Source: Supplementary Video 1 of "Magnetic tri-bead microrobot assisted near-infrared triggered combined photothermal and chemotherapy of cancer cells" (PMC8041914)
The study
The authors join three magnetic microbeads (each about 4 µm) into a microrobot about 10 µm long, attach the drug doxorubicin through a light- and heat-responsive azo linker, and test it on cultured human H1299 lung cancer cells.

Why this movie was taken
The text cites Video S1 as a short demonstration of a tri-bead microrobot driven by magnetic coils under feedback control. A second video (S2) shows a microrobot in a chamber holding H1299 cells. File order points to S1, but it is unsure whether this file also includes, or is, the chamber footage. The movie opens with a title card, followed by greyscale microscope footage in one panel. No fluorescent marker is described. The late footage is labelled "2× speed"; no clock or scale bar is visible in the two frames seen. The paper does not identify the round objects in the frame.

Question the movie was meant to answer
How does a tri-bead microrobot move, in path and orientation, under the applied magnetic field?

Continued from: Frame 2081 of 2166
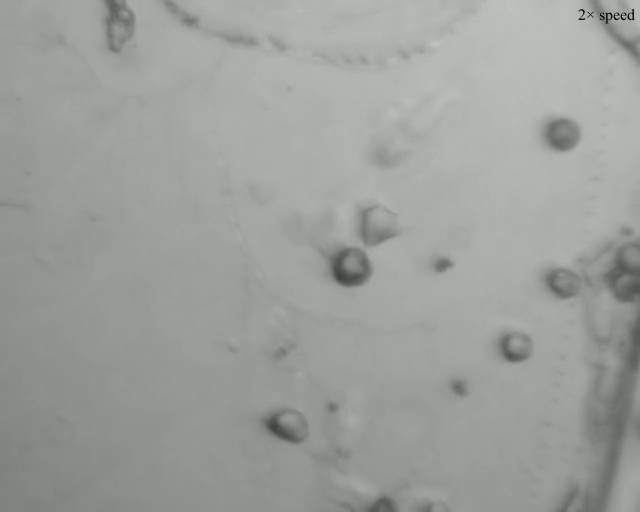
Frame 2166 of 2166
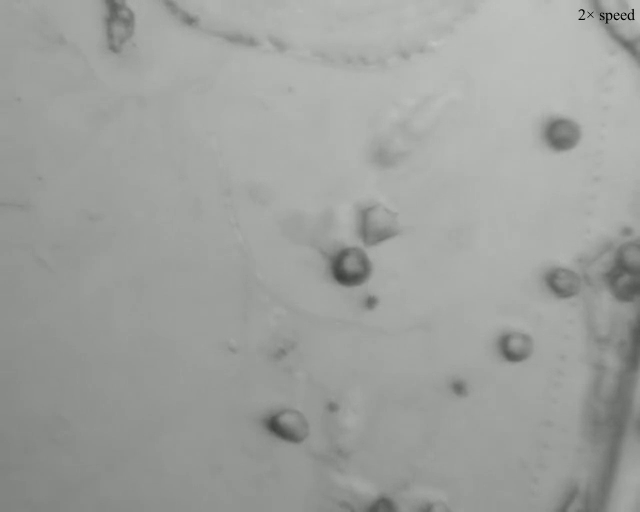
The microrobot is steered back to the round cell and partly around it, closing the loop around the pair. It ends within about half a body length of a spot it crossed when it first skimmed this cell, so the drive can bring it back to a chosen place with roughly its own length as the error, if that was the aim. It covers a little over four body lengths unevenly: it advances, nearly stalls, then curves along the cell's flank, fastest midway through the turn and slower at the end. During the stall its outline switches between elongated and compact, so the chain probably keeps turning while the heading is corrected, although a brief surface catch could do the same. A similar-sized dark speck nearby stays still, again favouring magnetic drive over current unless it is stuck.

The microrobot ends a little over half a body length from the round cell, still moving, with no visible contact. Because it returns so closely, the cell could be a target after all; my landmark reading is not settled.

The cell's rim and strand persist, and no neighbour blebs or detaches. The movie thus supports steerable transport among probable cancer cells, with changing body orientation, but shows no heating, drug release or killing. Doxorubicin's effects usually take hours, so unchanged cells cannot rule out a later response.

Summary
The carrier is a three-bead magnetic chain meant to bring linker-bound doxorubicin and near-infrared heating close to cancer cells; magnetic drive, not molecular recognition, does the targeting. Times are frame numbers, because the movie shows no clock and runs at 2× speed. After title cards announcing a chamber with cancer cells (frames 1–46), the probable microrobot travels along a channel, creeps past a stationary sphere, probably a bubble or droplet, and leaves along the midline (96–741). The footage then cuts to adherent and rounded cells, probably H1299 (746). There the microrobot rounds a touching pair, crosses flattened cells and passes over a spindle-shaped cell's tip, which keeps its place and shape (1021–1086). It creeps slowly off that tip, then crosses a nearly cell-free patch (1221). It weaves to a round cell and its angular neighbour, skims the round cell's rim without moving it (about 1540–1550), makes a side trip and returns, then loops around the pair. It ends a little over half a body length from the round cell (1531–2166). No blebbing, detachment, heating, drug release or killing is visible.

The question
The movie answers partly. The path is clear: the microrobot travels in straight runs and curves, slows near some obstacles, makes hairpin reversals, and closes a loop around the cell pair, returning to within about half a body length of an earlier position (frames 371–741, 1021, 1221 and 1531–2166). Stationary cells and reversals make magnetic steering much likelier than steady flow, and other particles add support: one outside the channel keeps pace with the microrobot (96–273), and one inside the second channel copies its short out-and-back excursion (745–790), as bodies sharing one field would. Orientation is only hinted at: the outline alternates between about 13 and 19 pixels long, fitting a rotating chain, but the three beads, rotation rate and body axis are not clearly resolved. The field direction and feedback commands are not displayed, and there is no field-off control, so the movie cannot show how motion follows the field.

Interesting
First, the microrobot passes over the spindle cell's tip and skims the round cell (1021–1086, about 1540–1550), yet neither shifts measurably. An apparent bend of the spindle tip is explained by the dark body covering it. Either the microrobot rides above the cells or it pushes too weakly to move anchored ones. Confidence is fairly high that there was no lasting displacement, low about contact. Side-view or confocal imaging with force-calibrated pushes would test it.

Second, the microrobot leaves every cell without lasting attachment. It may never truly touch, or bind too weakly to stay. Confidence is moderate that it leaves freely, low about why. Varied dwell times and bead coatings could separate these; retention matters for delivering drug.

Third, many cells in the open chamber are round, while those near the channel are often flattened, and a debris-edged patch is nearly empty (746–1221). Uneven adhesion, division or poor viability could explain this. The pattern is fairly clear, its cause is not. Viability dyes, mitotic markers and uniform surface coating would help.

